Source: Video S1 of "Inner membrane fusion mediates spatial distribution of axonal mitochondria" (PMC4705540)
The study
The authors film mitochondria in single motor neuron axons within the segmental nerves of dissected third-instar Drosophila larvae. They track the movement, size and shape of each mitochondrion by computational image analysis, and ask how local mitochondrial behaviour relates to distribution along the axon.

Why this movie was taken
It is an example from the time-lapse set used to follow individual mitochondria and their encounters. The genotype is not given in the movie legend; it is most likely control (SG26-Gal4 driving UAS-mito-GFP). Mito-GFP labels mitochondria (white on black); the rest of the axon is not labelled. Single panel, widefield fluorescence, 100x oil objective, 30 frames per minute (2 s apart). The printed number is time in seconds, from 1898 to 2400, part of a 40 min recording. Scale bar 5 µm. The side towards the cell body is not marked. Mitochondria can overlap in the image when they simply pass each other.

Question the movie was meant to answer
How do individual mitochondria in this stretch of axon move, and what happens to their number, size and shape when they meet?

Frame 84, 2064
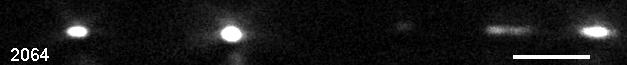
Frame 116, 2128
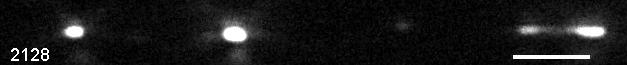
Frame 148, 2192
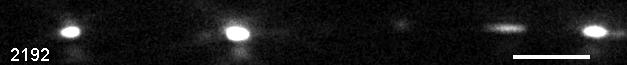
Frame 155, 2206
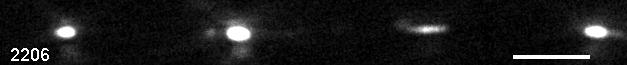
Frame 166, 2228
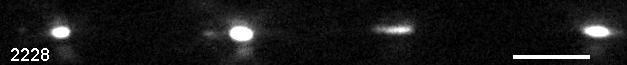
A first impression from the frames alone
Joined rods alternate between an even rod and a bright bead with thin tails, and may stretch beyond the summed length of the two original rods. Frames: the pair is an even rod at 2098, 2140 and 2184. At 2112 it is a compact bead with faint signal on both sides, and at 2170 a similar compact lobe with a dim link. At 2112 the distance from the rear tail to the edge of the far mitochondrion is roughly 5 µm by eye against the scale bar. The original rods sum to about 3.6 µm (note 3). Inference: two overlapping rods of fixed length explain a bright centre with dim ends, but end to end they cannot span more than their summed length. If the dim link is continuous, a mitochondrion was probably drawn into a thin tubule and later recoiled to about 2.7 µm. Thin mitochondrial tubules are known in other cells. The link looks nearly interrupted at 2112, so a separate small mitochondrion at the far one's flank is a serious alternative.

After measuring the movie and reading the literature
Paired mitochondria switch between rod and bead
In one movie, two small mitochondria beside a large bright one switch between a long dim shape and a short bright one; this may be simple sliding over each other and a faint neighbour, and stretching into a thin thread is not shown.

This concerns one pair of mitochondria in one contact in one movie. What was not tested comes first: I did not fit a model with two rods plus a third object, nothing here tests whether membranes or matrix are continuous, and the large stationary mitochondrion is saturated.

Seen: the pair alternates between an even rod and a compact bead beside the stationary mitochondrion, with at least three bead episodes. At frames 105-115 the bright lobe is 1.0-1.3 µm wide in 11 of 11 frames, against 2.6-2.9 µm when rod-like. This is far above noise. The pair also beads at frames 76-78, before it reaches the stationary body, so contact is not required.

The claimed stretch is unresolved. At 2110-2112 s, the time cited, the link drops to about 1.5% of the bead. It is below a low threshold in 6 of 6 frames 106-111, but above it in every listed frame 112-142. The connected part at 106-109 spans 3.8-4.1 µm; the summed rods are 3.4-4.1 µm, depending on how blur is counted. The later 4.9-5.6 µm distance includes signal on the stationary body's own flank. Such signal was there before the pair came.

Best reading, about even odds: the rods overlap to varying degrees, and a faint extension or hidden small mitochondrion supplies the dim link. Fixed rods fit 8 of 8 tested frames before contact. The stationary body's right tail fades as the left link grows and returns as it goes. Movie S6 shows a lookalike: a bright rod passes over a dim tail that was already present and stays behind.

Several results go against this. In contact, fixed rods fit only 2 of 20 tested frames, and rod lengths had already changed by frames 67-73. Total signal is roughly conserved, and the bead becomes a lasting longer rod when the link is lost. The tail exchange is weak in S4 and S2. One fused mitochondrion that shortens and re-extends is therefore a serious rival (about 30%), resembling contractions reported in mouse axons. A tubule remains possible (about 12%), but the stationary body's shift towards the pair is no proof of pulling, since it moves as far without the pair.

The source paper's Fig. S2A presents this movie as fusion, with two overlapping tracks until about 2180 s. Its Methods warn that long overlap can be ambiguous. I found no description of the bead or link. The deciding test is unsaturated imaging with one mitochondrion photoconverted.

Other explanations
1. One fused, deformable mitochondrion that shortens and re-extends, about 30%. For: poor fixed-rod fits in 18 of 20 contact frames; conserved signal; bead (16 px) becomes a lasting 28 px rod at f142-144 as the link goes. Against: two fixed rods fit 8 of 8 frames f76-90; the source tracks two mitochondria until about 2180 s. Untested: matrix continuity.
2. Thin tubule between pair and far body, drawn out and recoiling, about 12%. For: dim signal continuous in all listed frames f112-142, abrupt loss within 2 s, far body shifted about 9 px (0.6 µm) towards the pair between f80 and f120 while mid moved +6 and near -2 px. Against: near-zero link at 2110-2112, flank signal already present, and the far body also moves about 7 px with no pair present (f205-216), so the shift is not evidence of a tether. Width is below resolution.
3. Focus or tilt change, about 8%. Moving signal falls 48k to 32k near f36-38 and drifts 26k to 41k at f148-166, so absolute amounts are unreliable; mid and near stationary widths stay steady through f85-144, so focus alone hardly gives repeated 16-to-44 px changes.
4. Far-body halo alone: rejected, 3-16 per bin at most over most of the link.

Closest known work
Nearest opened: PMC4802380 (passages): mouse intercostal axons and neuromuscular synapses, mitochondria spontaneously shorten and re-elongate, longer ones look like pearls on a string, with redox/pH signals. Same: reversible shortening in axons. Differs: no second mitochondrion needed; redox not measured here. PMC4705540 (opened in part): same movie; reports overlap, fusion and reshaping. PMC13627768 (passages): review of reversible pearling with a continuous contour; continuity unproven here. PMC10215794 (passages): review of thin extending and retracting mitochondrial tubules, 80-200 nm, below resolution here. PMC7478960: abstract only. Left as new: only this one bead-rod sequence in a fly axon during contact, cause unsettled.

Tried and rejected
Two fixed rods only: 8 of 8 frames fit at f76-90, 2 of 20 at f104-142. Far-body halo as the link: too small. Bead brighter than both rods summed: no. Far-body shift as tether: it moves as much without the pair. Far-body narrowing (about 29 to 23.5 px around f145) as lost mass: saturated and declining already, so unusable. Left/right flank exchange as a general rule: weak in S4 and S2. S6 as a drawn tubule: rejected, the tail pre-exists and outlasts the bead. My earlier statement that the span is no longer than the summed rods was withdrawn, because it counted blur twice.

